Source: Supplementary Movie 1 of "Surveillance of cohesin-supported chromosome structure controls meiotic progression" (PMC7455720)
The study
The authors remove cohesin or a component of the synaptonemal complex (SC, the structure that joins paired homologous chromosomes) from germline nuclei of adult worms at chosen times, and test what this does to the progression of meiosis.

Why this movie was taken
It is the untreated control for auxin-induced depletion of the SC protein SYP-2. A live, immobilised adult carries syp-2::AID (degradable on auxin), but no auxin was given. Green is PLK-2::GFP, a kinase involved in chromosome movement in early meiotic prophase; red is mScarlet::SYP-3, an SC component. Single two-colour view of the germline: transition zone (leptotene/zygotene) at bottom left, early pachytene nuclei further along towards the upper right. Filmed for 7 min with a 60x lens; the methods give Z-stacks with 0.8 µm spacing every 10 s, but the file's frame count does not match this simply, so the time per frame is unsure. No clock or scale bar.

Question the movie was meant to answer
Without auxin, how are PLK-2 and the SC distributed in nuclei along this part of the germline, and does either change position over minutes?

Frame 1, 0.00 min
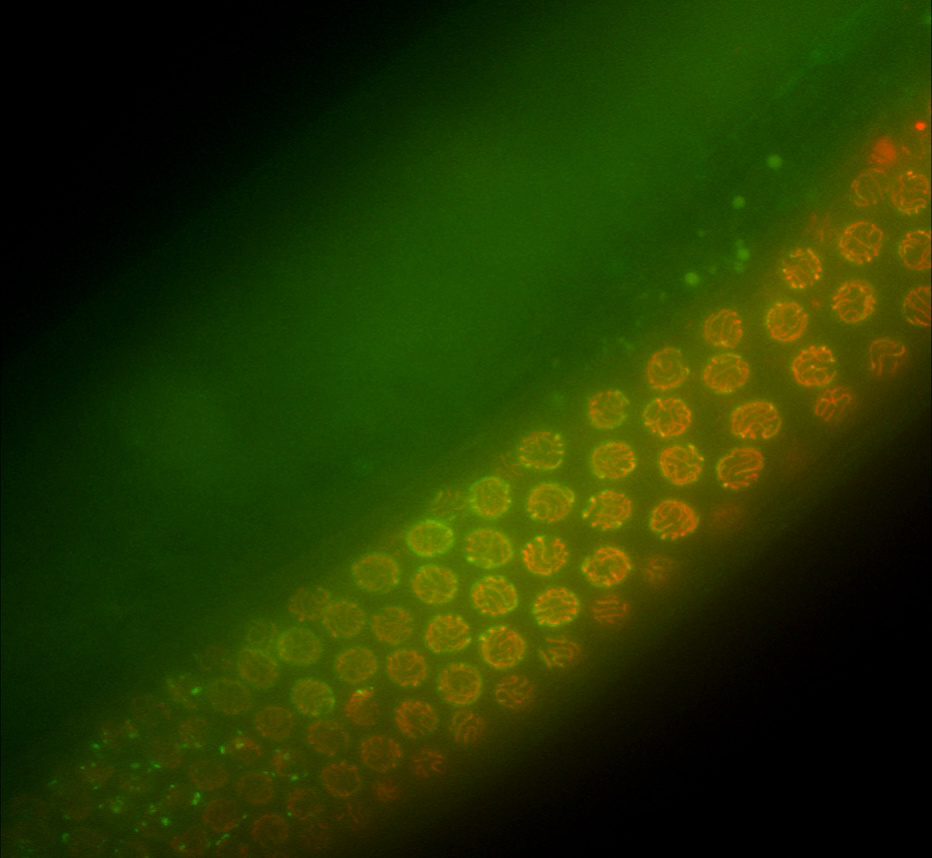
The worm's germline is a tube of nuclei that enter meiosis and progress as they move away from the distal tip, so position stands in for time. In the transition zone, chromosomes search for their homologues. From earlier work, PLK-2 is recruited to pairing centres, chromosome regions tethered through the nuclear envelope to cytoplasmic dynein, and promotes their movement and SC assembly. The SC then zips homologues together, and PLK-2 shifts from pairing centres onto it (PMC9998088). The study asks whether that later state depends on an intact SC; here SYP-2 should remain because no auxin was given, so this is the baseline.

Nuclei do not cross this boundary in step. Many transition-zone nuclei hold PLK-2 in a few bright foci or patches with faint SYP-3, as expected while pairing is active and synapsis incomplete, but rounder nuclei without bright foci, and with thin SYP-3 around the rim, lie among them. These may be further along, or cut at a level that misses their foci. At the border, at least three nuclei have SYP-3 gathered in a one-sided crescent beside PLK-2 patches, probably where SC assembly has begun on clustered chromosomes. One of these sits among early pachytene nuclei and probably lags behind them. Those neighbours have long SYP-3 threads, so synapsis is extensive, with PLK-2 around the rim and along the threads and some brighter peripheral spots, perhaps residual pairing-centre pools.

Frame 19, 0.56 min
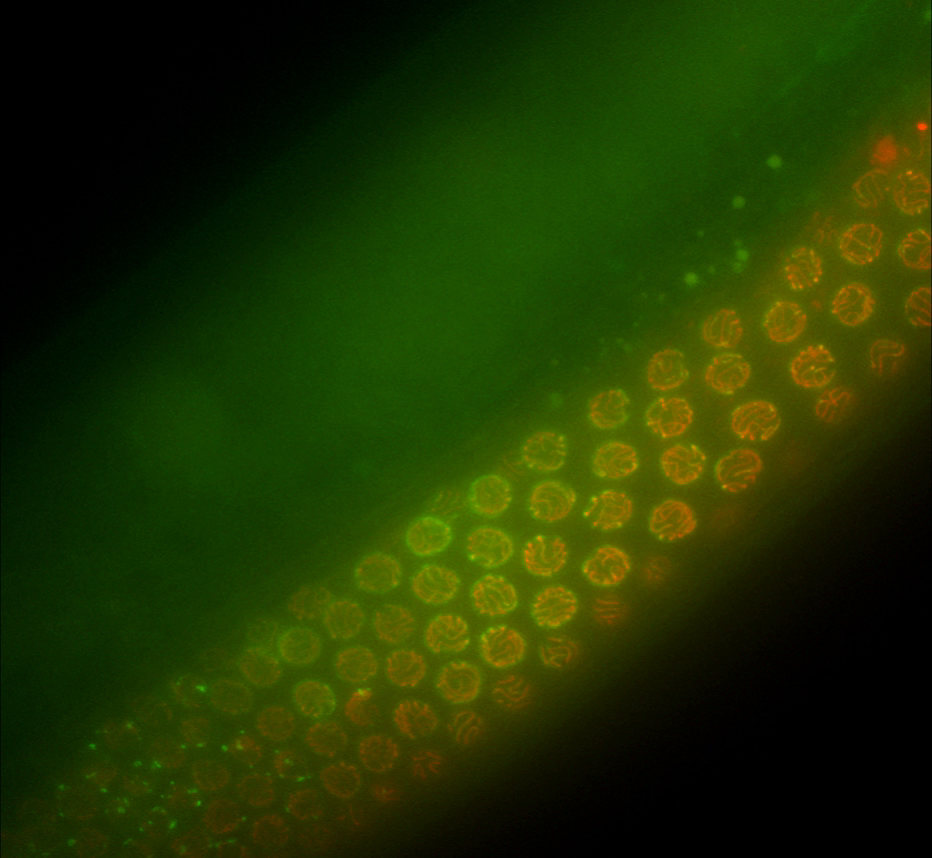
Within half a minute, chromosomes shift inside nuclei that themselves stay in place, while the developmental pattern along the germline holds. In the transition zone, the PLK-2 foci remain bright and compact but their arrangement within the nuclei changes. This fits pairing centres being pulled along the nuclear envelope by dynein, although the foci are too crowded to follow each one, and some may be moving in or out of focus.

In early pachytene the SYP-3 threads stay long and continuous, but several bend or change angle. In one of the more advanced nuclei, a thread crossing the nucleus becomes straighter. Synapsed chromosomes are therefore still mobile, probably because their envelope-attached ends keep being pulled, though slight nuclear rotation could contribute. PLK-2 stays on the rim and threads in these nuclei and does not gather back into transition-zone-like foci. The lagging nucleus also keeps its one-sided crescent, so its state has not resolved at this timescale.

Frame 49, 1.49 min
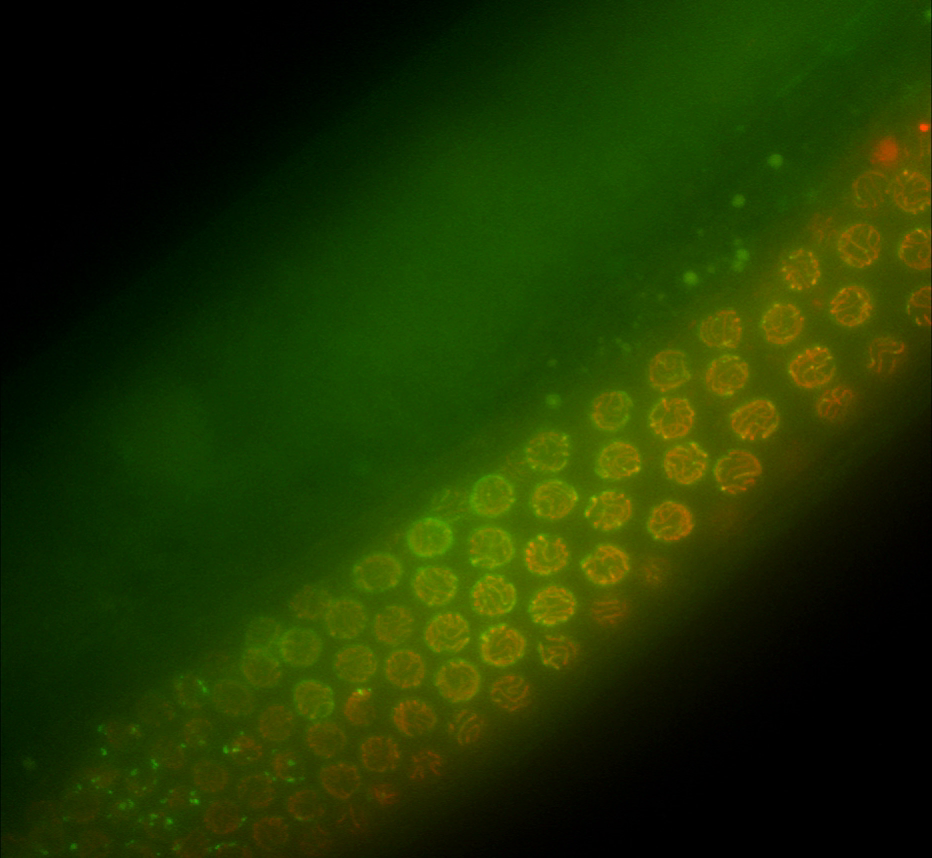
The chromosomes keep moving without any loss of synapsis. In the advanced nucleus noted earlier, the SYP-3 thread spanning the interior swings to a new angle over several tens of seconds. Elsewhere in early pachytene, threads bow, straighten and change spacing within the same nucleus, while adjacent nuclei change in their own ways. Whole-nucleus rotation or tissue drift alone would not readily produce this, so forces probably act on individual chromosomes, most likely through their envelope attachments; shifts in focus may still exaggerate some changes.

In the transition zone, PLK-2 foci rearrange again, and some isolated foci now appear as small clusters or short patches. That fits pairing centres gliding along the envelope and meeting or separating, but crowding prevents me from calling these pairing events.

PLK-2's stage-specific distribution persists: compact foci early, rim and threads later. The lagging nucleus also keeps its SYP-3 crescent and PLK-2 patch, so position within a nucleus changes much faster than meiotic stage.

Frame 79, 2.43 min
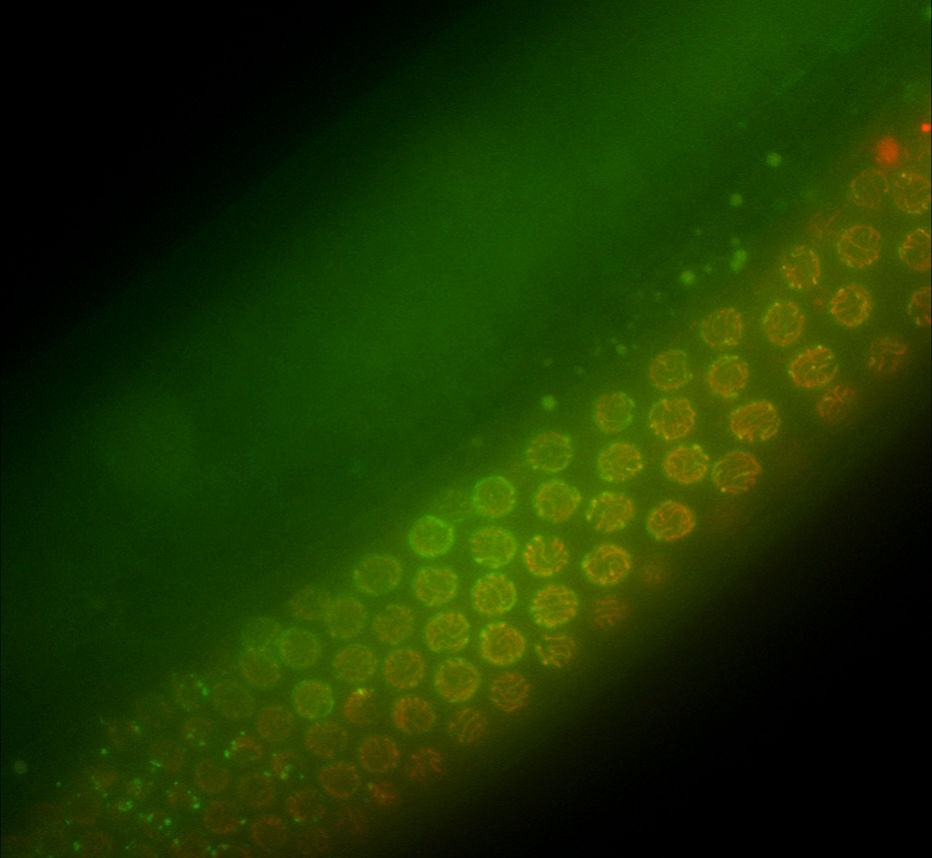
Synapsed chromosomes keep flexing while the SC remains assembled, so the mature SC behaves as a pliable structure that can bend without coming apart. In the advanced nucleus followed earlier, the SYP-3 thread crossing the interior goes from nearly straight to bowed within about half a minute, and by the end it curves alongside another thread. The nucleus itself hardly shifts and its neighbours keep much of their own thread layout, which again argues for forces on individual chromosomes, though a change in focal depth could alter the apparent curvature.

Some bright PLK-2 spots persist at the rim of pachytene nuclei, a few apparently where SYP-3 threads meet the periphery. Unlike the foci in the transition zone, several keep nearly the same place on their nucleus through this minute. They may be pairing-centre ends that still hold some kinase but are now pulled less, or are held by the stiff, crowded synapsed chromosomes behind them.

Transition-zone foci regroup once more, and the lagging nucleus keeps its crescent. No nucleus visibly switches PLK-2 pattern, as expected if stage progression takes far longer than minutes.

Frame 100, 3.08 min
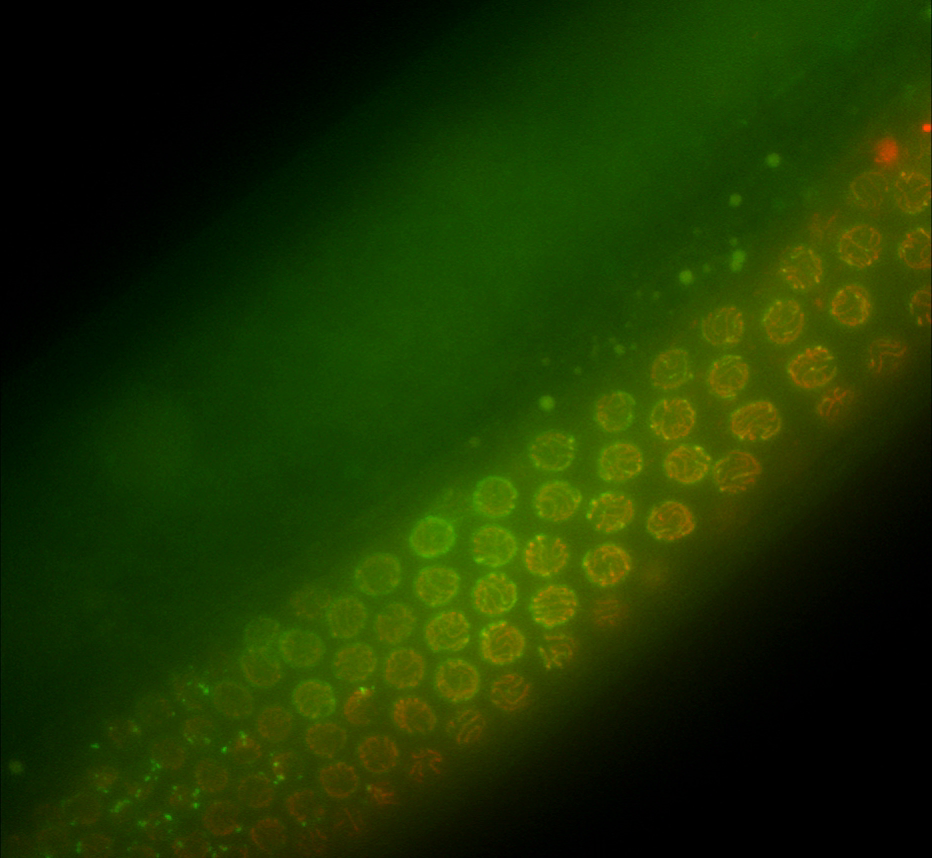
The two stages differ in how much they move. In the transition zone, PLK-2 foci regroup again, with several scattered dots giving way to short chains and patches. In early pachytene most nuclei keep their SYP-3 thread layout, with only local bending, and their PLK-2 spots also stay closer to their places than transition-zone foci do, so the difference is not just one of comparing dots with threads. In other work, SUN-1 aggregates, which mark the envelope attachments, average about 125 nm/s in the transition zone, whereas the attached X-chromosome end averages about 60 nm/s in pachytene (PMC6823321). The difference seen here fits that; falling CHK-2-dependent phosphorylation of SUN-1 is one possible reason.

The lagging nucleus keeps its SYP-3 crescent, and its PLK-2 patch stays at one edge, with a small separate focus beside it. Its neighbours, which share cytoplasm with it through the syncytial germline, hold PLK-2 on rims and threads. Each nucleus therefore probably sets its own PLK-2 pattern from its own chromosome state, perhaps unfinished synapsis here, rather than from a shared cytoplasmic cue alone. No nucleus changes pattern over this interval.

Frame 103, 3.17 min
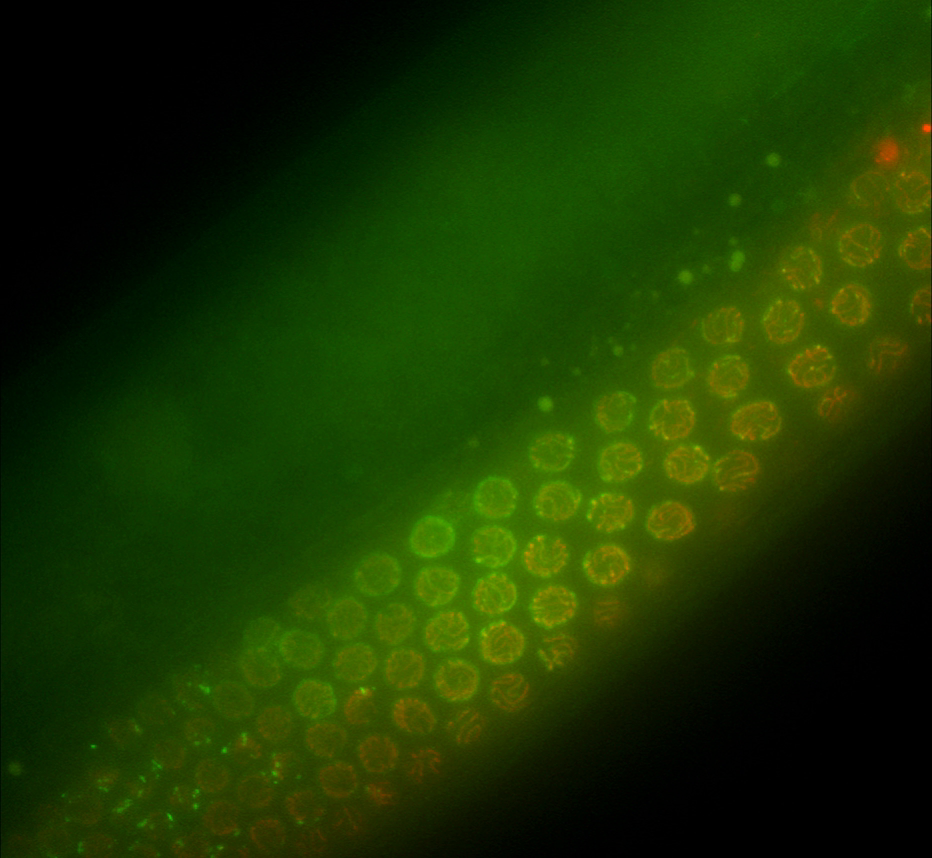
Over this short step, a single acquired time point of roughly 10 s, chromosomes move a little but no nucleus changes state. Early pachytene nuclei keep their SYP-3 thread layout almost unchanged; only in one near the outer gonad edge do the short arms of a bent thread visibly shift, and a small change of focus could contribute there. Synapsed chromosomes therefore move little in about 10 s, and the larger bends seen over half a minute or more must build up over several such steps.

PLK-2 looks slightly brighter everywhere, but the gut beside the gonad brightens by the same few per cent, so this is a change in illumination rather than recruitment of kinase. In the transition zone, PLK-2 foci shift within their clusters and several look like short dashes rather than dots. Pairing centres sliding along the envelope during the exposure could produce this, but so could neighbouring foci merging optically. The lagging nucleus keeps its crescent and its PLK-2 patch, and PLK-2 elsewhere stays on rims and threads.

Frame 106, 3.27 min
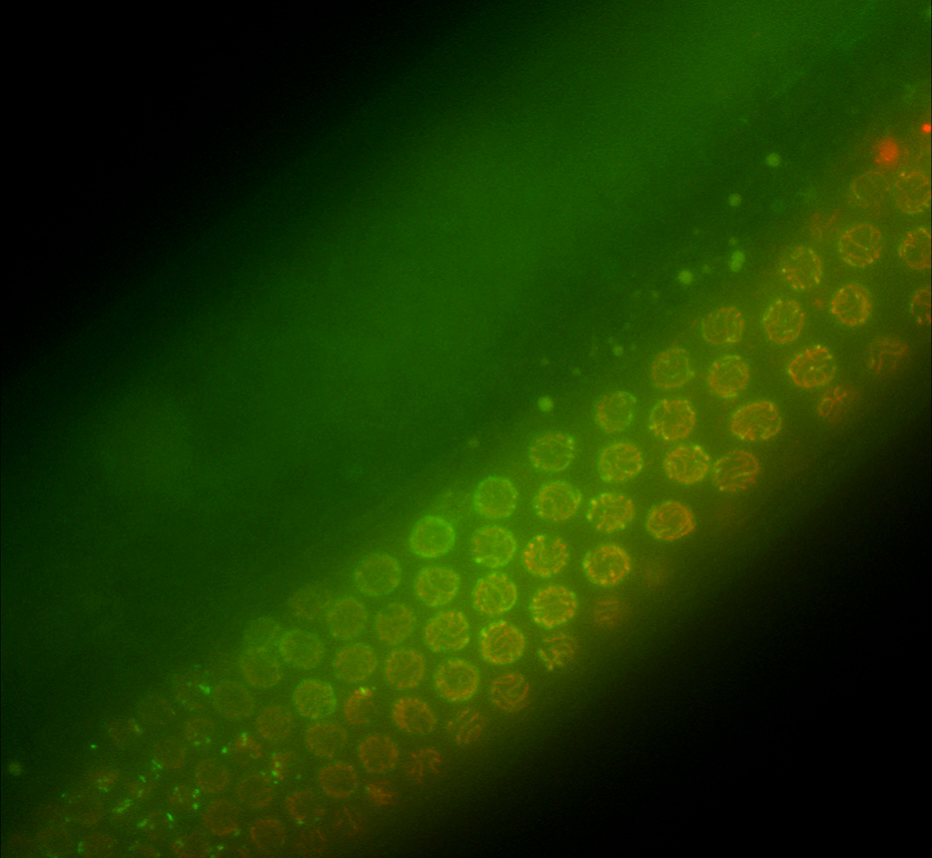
No nucleus visibly changes over this interval. The transition-zone PLK-2 foci and short dashes keep their arrangement, the early pachytene SYP-3 threads keep their curves, and the lagging nucleus keeps its crescent and PLK-2 patch.

This is not a pause in chromosome movement. The same acquired time point is being shown again, since each one fills six successive frames, about 11 s by the labels and close to the stated 10 s sampling. In other work, SUN-1 aggregates in the transition zone mostly move at 40 to 160 nm/s (PMC2991264), so real images six seconds apart should show at least some foci displaced, and nuclei at different stages would hardly stop together. The interval says nothing about how fast chromosomes move, and speeds should be read only from one acquired time point to the next.

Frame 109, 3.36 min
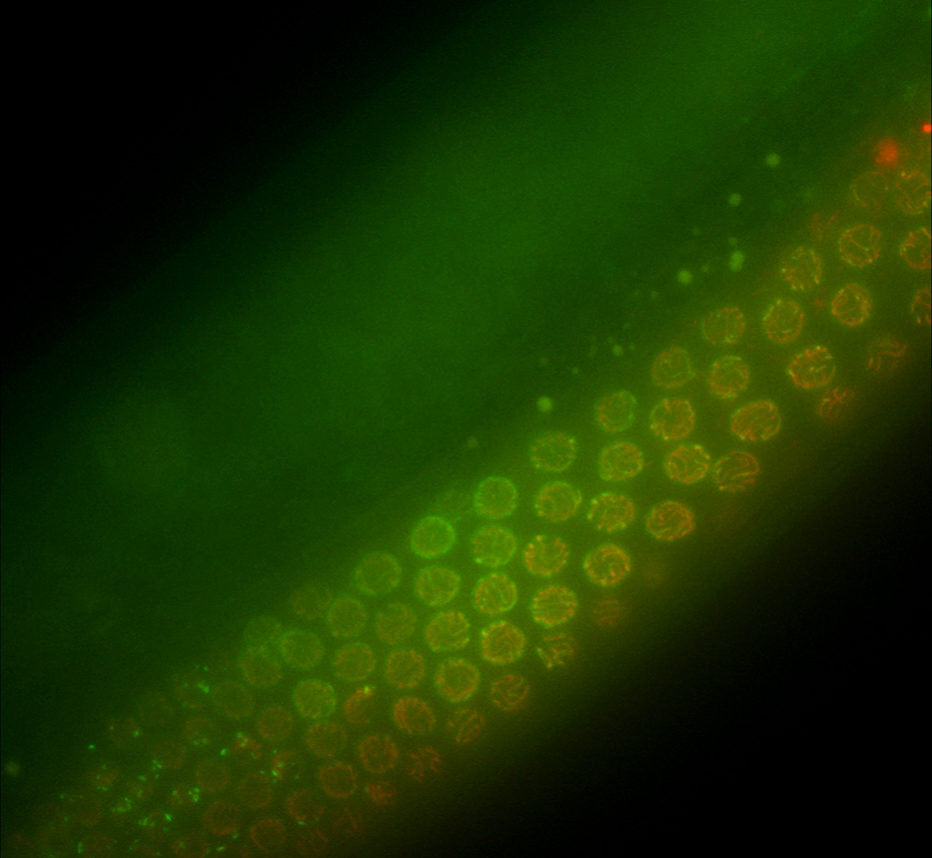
Chromosomes move again at the next time point, but far more in the transition zone than in pachytene. Early pachytene nuclei keep nearly the same SYP-3 layout, including the bent and hooked threads near the outer gonad edge, so synapsed chromosomes hold a curved shape over about 10 s. One advanced nucleus on the gonad's inner side changes more, with threads crossing it at slightly different spacing, though focus could alter which threads are seen.

In the transition zone, many short PLK-2 dashes are replaced by rounder dots in new arrangements. The dashes were therefore transient, probably pairing centres caught sliding during acquisition or briefly lying close together, rather than stable elongated assemblies.

In the lagging nucleus, the main PLK-2 patch slides along its edge toward the small separate focus, roughly halving the gap between them. Pairing centres there are therefore still mobile, although the SYP-3 crescent stays where it was and nothing suggests progression. PLK-2 elsewhere stays on rims and threads, slightly dimmer because the illumination has returned to its earlier level.

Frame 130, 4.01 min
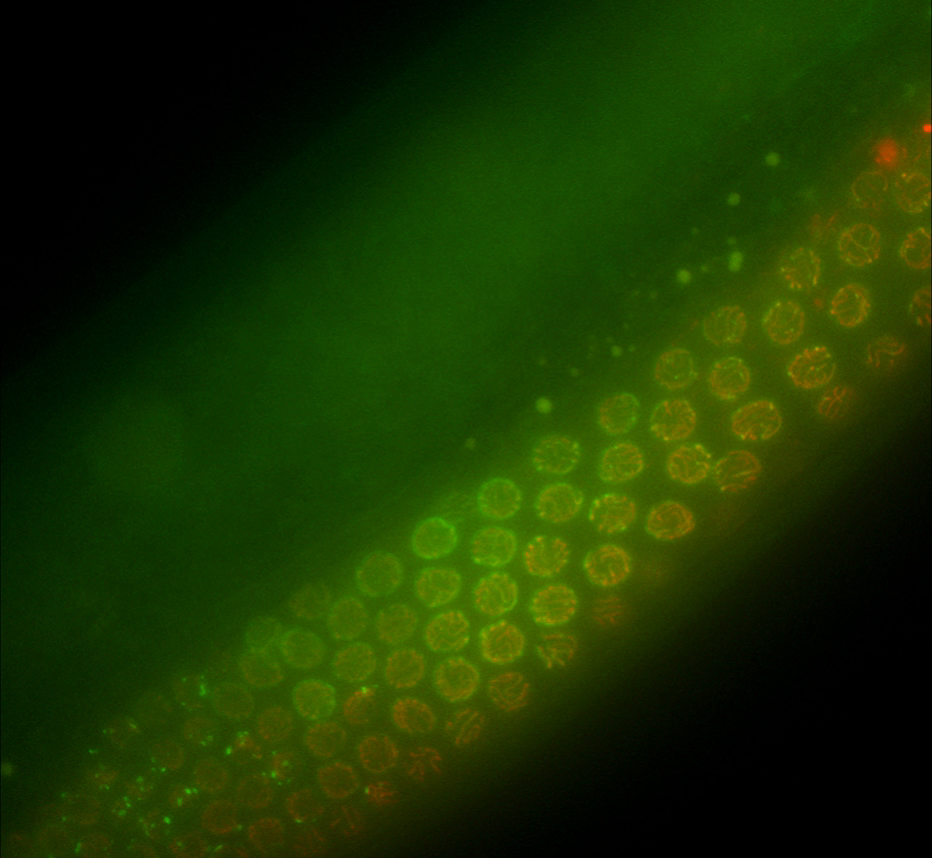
Pairing centres regroup while synapsed chromosomes bend only gradually. Early pachytene nuclei near the outer gonad edge, where the focal plane grazes the nuclear surface, keep recognisable SYP-3 loops, hooks and parallel threads over this half minute or more, with modest changes of curvature. A nucleus further along shows a larger change in how its threads cross. SYP-3 stays in long threads throughout, so nothing here involves visible disassembly.

A nucleus at the outer gonad edge beside the transition zone brings a PLK-2 focus into clear view next to its SYP-3 threads; the focus becomes about twice as bright in about 10 s and then holds. Its threads have also sharpened over the movie so far, so the focus probably came into the focal plane rather than being newly recruited, but local recruitment is not excluded.

In the lagging nucleus, the small PLK-2 focus separates from the main patch again after having come close to it, and the SYP-3 crescent stays on the same side. Pairing centres there seem to approach and part without leaving their edge. Transition-zone PLK-2 foci regroup again, and PLK-2 in pachytene stays on rims and threads.

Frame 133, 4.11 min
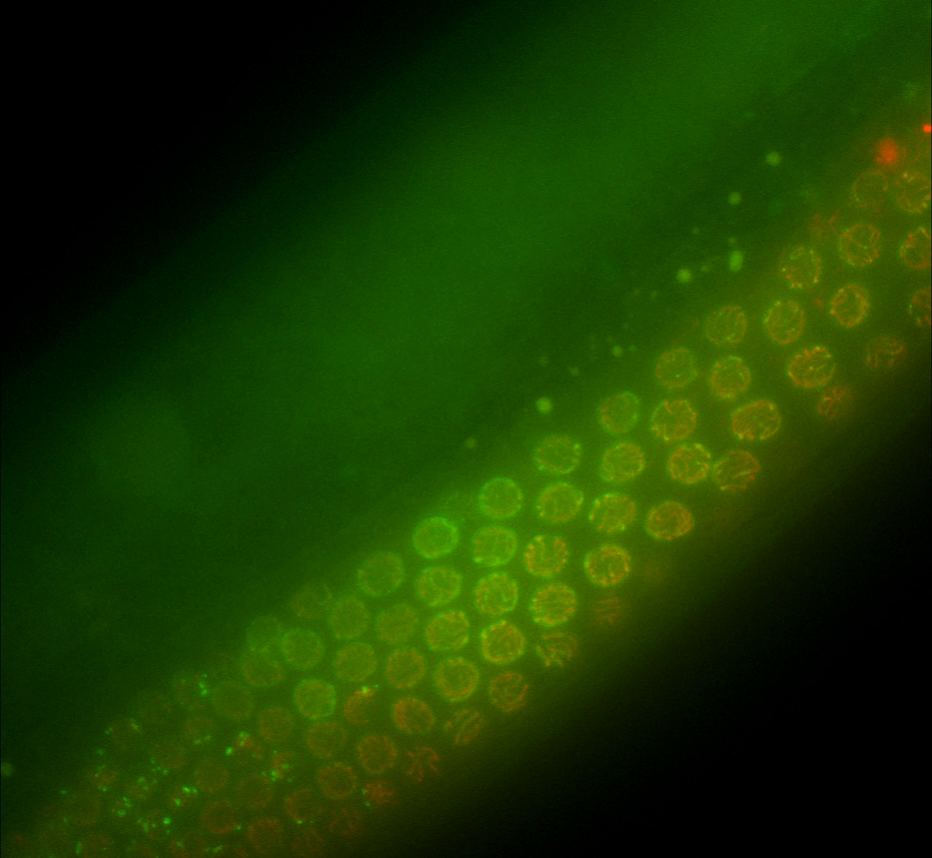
Pachytene chromosomes barely change over this single time point, while pairing centres keep moving. In early pachytene, hooked, looped and parallel SYP-3 threads all keep their layout with only slight shifts, so bending of the SC is slow compared with the roughly 10 s between images. PLK-2 appears about a tenth brighter across the whole field, but the gut brightens equally, so this is an illumination change and not kinase recruitment; it also lowers the contrast of SYP-3 against PLK-2.

The outer-edge nucleus beside the transition zone now shows a second PLK-2 focus close to the first, at the same side of the nucleus. A pairing centre sliding round the envelope into the focal plane, or two foci separating, would both look like this.

The lagging nucleus keeps its SYP-3 crescent, with PLK-2 as a compact patch and a small separate focus at the same edge. Transition-zone PLK-2 foci shift within their clusters, and PLK-2 in pachytene stays on rims and threads.

